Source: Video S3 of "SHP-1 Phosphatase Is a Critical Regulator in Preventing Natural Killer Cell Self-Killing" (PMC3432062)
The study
The authors use lentiviral shRNA to lower SHP-1 in primary NK cells from C57BL/6 mouse spleen, then test what this does to the cells' activity and fate in culture. They set up a live-imaging assay to watch NK cells and target cells over time.

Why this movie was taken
It is one of the control movies for setting up that assay. According to the caption, it shows YAC-1 cells, a tumour line used as NK targets, with no NK cells added. YAC-1 cells are loaded with the cytoplasmic dye CellTracker Green CMFDA (green). The medium contains 7AAD, a nuclear stain taken up by dying cells (red). Cells sit in a well at 37°C in buffered salt solution with 10% serum and IL-2. Single panel, green over a grey transmitted-light image, 10X objective; methods give one image every 25 s for up to 5 h. No printed clock or scale bar. Smaller unlabelled grey bodies are also visible; the caption does not identify them, so the match to this caption is not fully certain.

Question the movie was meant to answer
Under these labelling and imaging conditions, how do the green signal and 7AAD staining of YAC-1 cells behave over time without NK cells?

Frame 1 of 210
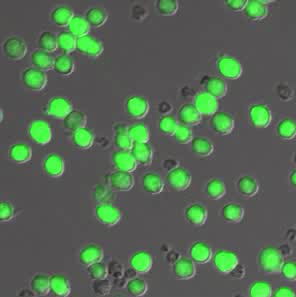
YAC-1 lymphoma cells sit here as living targets without an identified killer, so the movie tests how well they survive and hold their dye unprovoked. The line is known to carry little MHC class I and to display NKG2D ligands, which makes it easy prey for NK cells. CMFDA crosses the membrane, is cleaved by esterases and reacts with thiols such as glutathione, so it stays in a cell whose membrane is intact. 7AAD is largely excluded until that membrane fails, then binds DNA. Death by lysis should therefore couple CMFDA loss to nuclear 7AAD gain, whereas bleaching or slow dye export would dim cells without 7AAD.

At the start the population looks largely intact: round, non-adherent cells, single or in loose clusters, retain CMFDA, and no nucleus shows obvious 7AAD. Loading varies widely, probably through differences in cell volume, thiol content and esterase activity. A few cells are faint, including a patchy one touching a brightly loaded neighbour; it may be leaking or damaged, or simply poorly loaded or out of focus. The smaller, dark, CMFDA-negative bodies also lack visible 7AAD. They could be debris, old cell remnants or small lymphocytes, so the absence of NK cells rests on the caption.

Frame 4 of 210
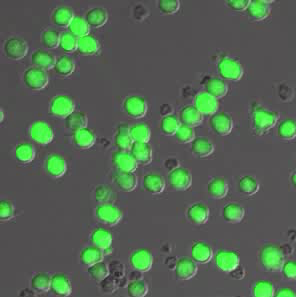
One isolated YAC-1 cell has abruptly begun to bleb while its membrane still holds. It was smooth and round, then its outline broke into knobs within a frame, and it is now angular with a ragged fringe, yet it keeps bright CMFDA and shows no 7AAD. Fast blebbing means actomyosin contraction is squeezing cytoplasm out where the cortex detaches from the membrane. Early apoptosis is a likely cause: in other cells, caspase-3 cleaves and activates ROCK1, driving such contraction before the membrane leaks. Reversible blebbing remains possible, and only later 7AAD entry would confirm death. No small grey body touches this cell beforehand, which favours a spontaneous event over an attack.

The extra cell in the lower cluster is a newcomer: it drifted in out of focus and settled there, bearing a small CMFDA-positive protrusion or fragment. The patchy faint cell neither fades clearly nor gains 7AAD, so active leakage now looks less likely.

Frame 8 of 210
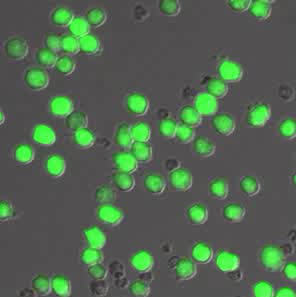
The blebbing YAC-1 cell is still remodelling its cortex with its membrane apparently sealed. Its body broke into many knobs, then most of them were drawn back within two frames, leaving a compact, rounder cell with a ragged fringe on one side. In other cells, blebs retract when actin and myosin reassemble beneath the detached membrane, which takes ATP, so this cell probably still has energy. Its CMFDA looked patchy at peak blebbing but is bright again on rounding up, which fits cytoplasm being redistributed rather than lost. Without 7AAD entry, early apoptosis and reversible blebbing both remain open, since apoptotic blebs can retract too.

The newcomer in the lower cluster is also motile. Its small CMFDA-positive piece became a neck reaching its neighbour, so it was probably a protrusion rather than a fragment; the neck then shortened as a pointed protrusion formed on the opposite side, suggesting that the cell shifted its polarity. Elsewhere, cells hold their dye and show no obvious 7AAD.

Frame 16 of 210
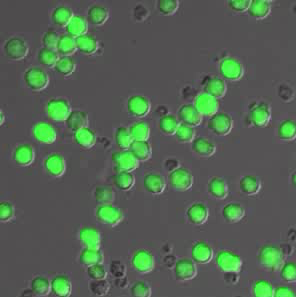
The blebbing YAC-1 cell has not settled: its cortex keeps cycling, throwing out knobs, drawing them in and throwing out more, and it is now losing dye. Its total CMFDA has fallen to about two thirds of the starting amount, whereas other cells keep about nine tenths, so redistribution no longer explains the dimming. Dye could have leaked through brief membrane breaks, or left in blebs too thin or too far out of focus to register. No 7AAD is visible. The CMFDA-bright body is more compact, and knobs that look dark and poor in dye cluster on one flank. They may be thin blebs holding little cytoplasm, or pieces starting to detach. Sustained blebbing with shrinkage and dye loss makes early apoptosis more likely than a brief contraction, though it does not prove it.

The newcomer in the lower cluster has withdrawn its pointed protrusion and swung sideways, now tapering toward the neighbour it still touches. A cell at the left margin has likewise lost its ragged side and become round. Such reversible shape changes, with dye retained, suggest motile, living cells. The patchy faint cell holds steady, so poor loading probably explains it better than leakage. No nucleus shows obvious 7AAD.

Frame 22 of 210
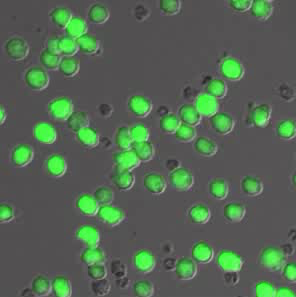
YAC-1 cells are still settling out of suspension and joining clusters, so the number of cells in view can change without division or death. A full-sized, brightly loaded cell appears between one frame and the next beside a faint cell. No neighbour shrinks or loses CMFDA, so it probably sank from above. It then moves round the faint cell over the next few frames until it also meets the bright cell below. Nearby cells do not shift with it, so field-wide drift is unlikely; rolling, weak adhesion or crawling could each explain the move. A small dark body lands separately, with neither CMFDA nor obvious 7AAD. It touches no YAC-1 cell, and its identity stays open.

The blebbing cell shows no 7AAD, but it keeps losing dye: its total CMFDA is now a little under three fifths of the start, while comparison cells keep more than four fifths. Its bright body is narrower and lopsided, with dye-poor material persisting along one flank. Shrinkage with continued dye loss further favours early apoptosis over a passing contraction, without proving it. Other cells dim only slightly and show no death.

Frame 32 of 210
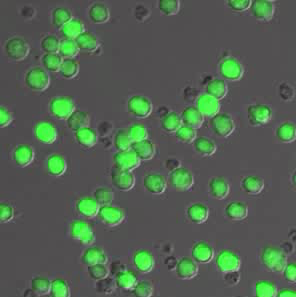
The blebbing YAC-1 cell is still reshaping its cortex, but its dye loss has stopped. After several knobbly, irregular frames it has regained a broader, more even outline, with patchy CMFDA reaching back into the flank that had looked dye-poor. Those knobs were therefore probably blebs still joined to the body rather than detaching pieces. The total CMFDA holds at about three fifths of the start without recovering, so the missing dye really left the cell rather than sitting in withdrawn blebs. Any leak has probably closed. Recovery and a pause in apoptosis both remain possible, since apoptotic blebs can also retract.

The motile cell in the lower cluster pulls its tapered end off its neighbour and moves away, leaving a narrow CMFDA-filled lobe on the side it left. Probably adhesion is weak enough for cortical contraction to break. Another brightly loaded cell arrives abruptly among the grey bodies below, probably by settling from above.

One grey body shifts quickly to lie beside another, then stays. That fits rolling or lymphocyte motility, so its identity remains open. No YAC-1 nucleus shows obvious 7AAD.

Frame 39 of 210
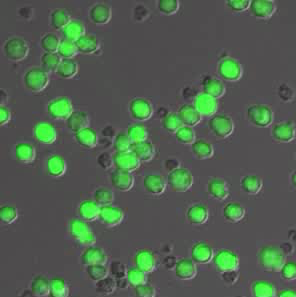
The blebbing YAC-1 cell stops blebbing and rounds up into a smooth, broader body, still without 7AAD. It does not regain its dye: the CMFDA looks more even but dimmer, as the cytoplasm that remains spreads through a wider outline. Actomyosin may have re-anchored the membrane, which would make this reversible blebbing. A dying cell that has stopped contracting and relaxed or swollen would look the same, so the rounding alone does not show recovery.

The YAC-1 cell next to it now follows. It was smooth and round, then within a few frames turns angular, grows small dark knobs and begins to dim. No grey body touches either cell. Two blebbing neighbours could share a local insult or simply coincide.

A grey body emerges at the edge of the central cluster, rests against dye-loaded cells, then shifts outward within a few frames. Those cells keep their shape and CMFDA, so this brief contact shows no sign of killing, although lysis could take longer. The body could be a small lymphocyte or loosely attached debris.

The brightly loaded newcomer leaves the grey bodies and joins a bright YAC-1 cell above, so its contacts are weak enough to exchange. The motile cell keeps its dye-filled lobe and lengthens, consistent with sustained polarity. No nucleus shows clear 7AAD.

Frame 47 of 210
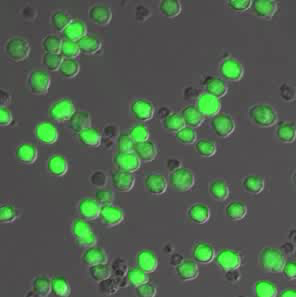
The YAC-1 cell beside the former blebber goes on blebbing and losing dye. Small dark knobs persist on its outer side, its CMFDA-filled body shrinks, and its total CMFDA falls below two thirds of the start, faster than in resting cells. Shrinkage with blebbing fits apoptosis, although no 7AAD appears. The former blebber stays round, smooth and dim.

The unidentified grey body near the central cluster keeps moving away from the YAC-1 cells, step by step, toward the faint cell of the cluster below, while the other grey bodies nearby stay in place. Local movement in one direction fits a motile small lymphocyte better than settled debris, although rolling in slow convection could also do it. The YAC-1 cells it left keep their shape and CMFDA, so delayed killing from that contact is not evident so far. None of the grey bodies shows a stable 7AAD signal.

The motile cell below changes from a long taper to a rounder body joined by a waist to its dye-filled lobe. This is probably a contracting rear like a uropod; division is less likely because the lobe is much smaller than the body. No YAC-1 nucleus shows clear 7AAD.

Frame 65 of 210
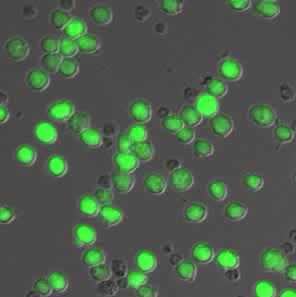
The motile YAC-1 cell in the lower cluster has drawn its rear lobe back into the body. It stays elongated at first, then the waist disappears and it rounds up with only a small fringe. The lobe rejoined the cell instead of separating, which argues against division and fits a uropod-like protrusion absorbed as polarity collapses.

The cell beside the former blebber has now lost more than half of its CMFDA and about a quarter of its dye-filled area, and its dark knobs persist. Shrinkage, blebbing and dye loss together favour apoptosis there. A small cell below the cluster nearest the dark bodies also loses about a quarter of its starting dye within ten frames, so leakage of this slower kind is not confined to one place. Neither shows 7AAD.

The unidentified grey body stops its retreat, turns back toward the central cluster and parks between that cluster's lowest cell and the faint cell below. It stays there for roughly five minutes, so its path was not steadily one-way. Adhesion or simple trapping could hold it. Both neighbours keep CMFDA and exclude 7AAD, so there is still no sign of killing.

Resting, moderately loaded cells have lost roughly a third of their CMFDA signal smoothly since the start, which fits bleaching or slow dye export rather than lysis. More small dark bodies appear, probably by settling.

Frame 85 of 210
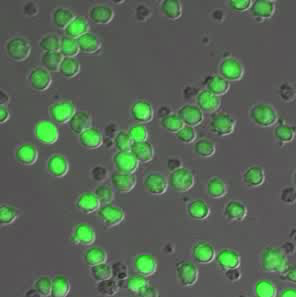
One heavily loaded YAC-1 cell, in the cluster nearest the dark bodies, probably ruptures about 32 min in. It is uniformly bright for more than seventy frames, then within two or three frames its bright area contracts and it becomes a moderately bright, patchy cell with a clear rim in the same place. In the first frame of the loss the medium around it brightens faintly, most strongly near the cell, and this halo is gone in the next frame. That brief puff suggests dye released into the medium, which a bright cell merely lifting off another would not produce; a brief glow of the whole field is harder to exclude because it is so faint. Membrane rupture would release dye bound to small thiols while protein-bound dye stays behind, but no 7AAD entry follows. A grey body lies close by without touching for long, so contact-triggered damage cannot be excluded, but nothing shows an attack.

A neighbouring cell becomes knobbly for several frames and then smooths again while keeping its dye, suggesting reversible cortical blebbing with an intact membrane. The parked grey body shifts away from the central cluster, and both former neighbours retain CMFDA without 7AAD, further weakening the case for killing there.

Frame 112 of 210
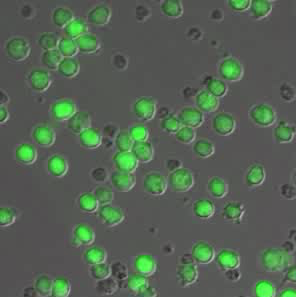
The most heavily loaded YAC-1 cell has probably ruptured, with no killer in contact. It swells out one large CMFDA-filled lobe toward its neighbour, and over the next few minutes its body shrinks while the lobe stays bright. The lobe then fades to a haze within two to three minutes, and the body dims to moderate brightness but keeps its rim; together they lose about half of the cell's recorded dye. Such a lobe suggests cytoplasm pushed through a weakened cortex; the joint dimming suggests that both shared contents and leaked when the membrane failed. Small CMFDA-thiol conjugates would escape first, leaving protein-bound dye. No nuclear 7AAD follows yet, so a brief breach that resealed, or slow staining, is possible. A bright object lifting out of focus explains the shrinking body less well. This strengthens rupture as an explanation for the earlier abrupt dye loss.

Another heavily loaded cell, alone above the central cluster, dims as it broadens, perhaps through flattening or leakage. Across the field an isolated cell becomes strongly knobbly and loses about a third of its remaining dye while it does so. Slower dye loss during blebbing therefore recurs, again without 7AAD.

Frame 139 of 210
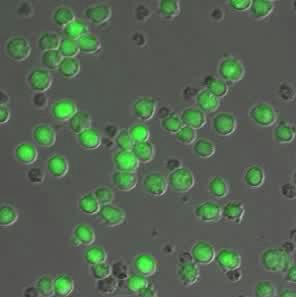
Abrupt CMFDA loss recurs without 7AAD entry, now in two heavily loaded YAC-1 cells, side by side near the lower margin. Each drops to less than half of its brightness between one frame and the next, that is within 25 s, and the second follows the first by about four minutes. Both stay in place, so leakage through a breached membrane fits better than a bright cell lifting off another; small dye conjugates would escape while protein-bound dye remains. So fast a loss rules out bleaching and slow export. No attacker is visible, so dye loss alone would be an unreliable sign of NK killing here. Resealing or delayed nuclear staining could explain the missing 7AAD. The cell-free medium also carries a faint and growing CMFDA-like haze, as released or exported dye would produce, though out-of-focus cells could add to it.

Another cell elongates until it meets the knobbly cell beside it. Its peak brightness falls by about a third while its total dye falls by little more than a tenth, so it dims mostly because its cytoplasm is thinner.

Three grey bodies and a tiny speck travel toward the same side while YAC-1 cells stay put. Shared direction favours convection, weakening my lymphocyte-motility reading. One body stays for about five minutes beside a bright YAC-1 cell, moving round its edge; the cell keeps its dye.

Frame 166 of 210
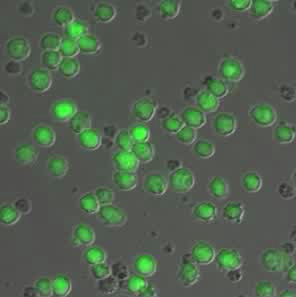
Two more isolated YAC-1 cells probably breach their membranes here. Each dims slowly, then drops to a dim residue between one frame and the next; the second follows its neighbour by four frames, under two minutes. Both stay in place and roughly keep their size, but their edges turn paler and softer in transmitted light, as expected if dissolved cytoplasm escapes and refractive contrast falls. That strengthens leakage over bleaching or slow export. Neither nucleus gains clear 7AAD, so staining either lags or stays below detection.

One grey body had touched both cells in turn. It moved round the edge of the first, crossed to the second, and left the field of each about seven to eight minutes before that cell lost its dye. The cells lost dye in the order in which they were touched, so a delayed lytic hit cannot be excluded. Elsewhere, though, similar losses came without any visible contact, so spontaneous or light-induced damage still fits the caption better. Another grey body later reaches a dye-loaded cell at the margin, which so far stays bright.

The cell that had spread toward its knobbly neighbour rounds up and separates. Its centre brightens slightly although its total dye does not rise, which supports thinning as the main cause of its earlier dimming.

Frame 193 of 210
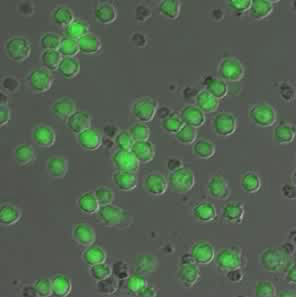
Dye loss hits three more heavily loaded YAC-1 cells. The very bright cell touching the faint one holds its CMFDA, then falls to well under half of its brightness between one frame and the next. About three minutes later, one in the central cluster and one near the lower margin drop in the same way and within the same frame, although they lie far apart and share no contact. All three stay in place, and none shows clear nuclear 7AAD or a grey body in contact, so spontaneous membrane breach remains the best reading. Coincidence can explain the shared frame; so could a trigger common to the whole field. The bias toward bright cells suggests light-driven damage: excited fluorophores can harm cells during time-lapse imaging (shown for rhodamines, PMC11503488), and more dye means a larger dose. Losses are also easiest to notice in bright cells, and some bright cells still hold their dye.

A flattened, dim cell below the central cluster pushes a pale, dye-poor lobe to one side, probably a large bleb over a weakened cortex. An isolated cell across the field does the same while its dye fades over many frames. The grey body that reached the marginal cell has left, and that cell stays bright, so the contact shows no sign of killing.

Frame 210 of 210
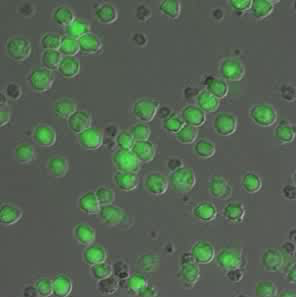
The YAC-1 population ends largely quiet: no further abrupt CMFDA loss occurs over these frames, and several cells in the central and upper clusters stay bright. Sudden losses have come singly or in pairs over more than 45 min rather than as a spreading wave, so any light-driven damage must vary between cells, probably with dye load and antioxidant reserve. The flattened cell below the central cluster keeps its pale, dye-poor lobe without drawing it in, suggesting that its cortex has not been rebuilt there. The isolated cell with a similar lobe fades further. The knobbly cell elsewhere holds the same knobs, unmoving, at less than half of its starting dye, which suggests an arrested cortex rather than active blebbing.

No YAC-1 nucleus shows clear 7AAD at the end, including in cells that lost CMFDA much earlier. In the paper's movie with NK cells added, many cells do turn visibly 7AAD-positive, and one target that loses CMFDA in a single frame looks much like the losses here. Lasting rupture should therefore have allowed staining by now. Either those breaches resealed, the 7AAD signal is displayed too weakly here, or the dye loss had another cause. With no stained nucleus in this movie, these cannot be separated. CMFDA loss alone is thus poor evidence of killing.

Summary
YAC-1 cells trap CMFDA by coupling it to thiols, and an intact membrane should keep 7AAD off their DNA. Over 210 frames (about 87 min, if one frame is 25 s), most cells stay round and dye-filled while the population dims gradually, resting cells keeping roughly half of their signal. Early on, cells settle and exchange contacts. One blebs from frame 3 (1 min), loses about two fifths of its CMFDA by frame 22 (9 min), then turns smooth and round by frame 39 (16 min) and holds that dye level to the end. Its neighbour starts blebbing near frame 36 (15 min), shrinks and loses over half of its dye. A motile cell makes and then absorbs a rear lobe (frames 32–65, 13–27 min).

From frame 76 (31 min), nine brightly loaded cells lose much of their CMFDA abruptly, most of them between one frame and the next (frames 76, about 107, 123, 133, 157, 161, 185 and two at 193, up to 80 min). Several also lose their refractile rims, one first pushes out a dye-filled lobe, and a faint CMFDA-like haze builds in the medium, all of which suggest that cytoplasm leaked through a breached membrane. No YAC-1 nucleus becomes clearly 7AAD-positive.

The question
The movie answers partly. Without identified NK cells, most YAC-1 cells keep CMFDA for over an hour, but it declines slowly in nearly all and suddenly in a minority of bright ones (compare frames 1, 47, 139 and 210; events at 76, 107, 157 and 193). 7AAD is never clearly seen in YAC-1 nuclei. Dye loss alone would therefore overcount killing. The low 7AAD background is encouraging, because the companion movie with NK cells (Video S1) shows plainly 7AAD-positive cells. Its medium also has a red tint that is absent here, so the 7AAD display may differ, and this movie alone cannot show that 7AAD would be detected. The grey bodies might be lymphocytes. One touched two cells in turn seven to eight minutes before each lost its dye, and one marginal cell long beside such a body is dim in frame 210, so "no NK cells" rests on the caption.

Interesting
First, CMFDA loss separates from 7AAD entry, and dye-poor lobes appear late (frames 160–210). Light-driven damage with small or resealed breaches is possible. I am fairly sure of the sudden losses and unsure of the cause. Vary light dose and dye load, add antioxidants, image unexposed fields at the end, and permeabilise cells to check 7AAD detection.

Second, blebbing goes with slower dye loss in at least three cells (frames 3–22, 36–61 and 85–112). The first stops blebbing and keeps its remaining dye for over an hour, which could be a resealed, recovered cell or one that has died and gone still. Later apoptosis is therefore not excluded: ROCK1 cleavage by caspases drives blebbing in other cells (PMC8087448). I am confident of the dye loss, unsure of the fate. Combine a caspase-3 reporter and annexin V with ROCK or myosin inhibition.

Third, a YAC-1 cell polarises, detaches from a neighbour and withdraws a uropod-like lobe (frames 32–65). Such motility could alter how often targets meet NK cells. I am moderately sure it is active; imaging F-actin and myosin, with an actin inhibitor, would test this.

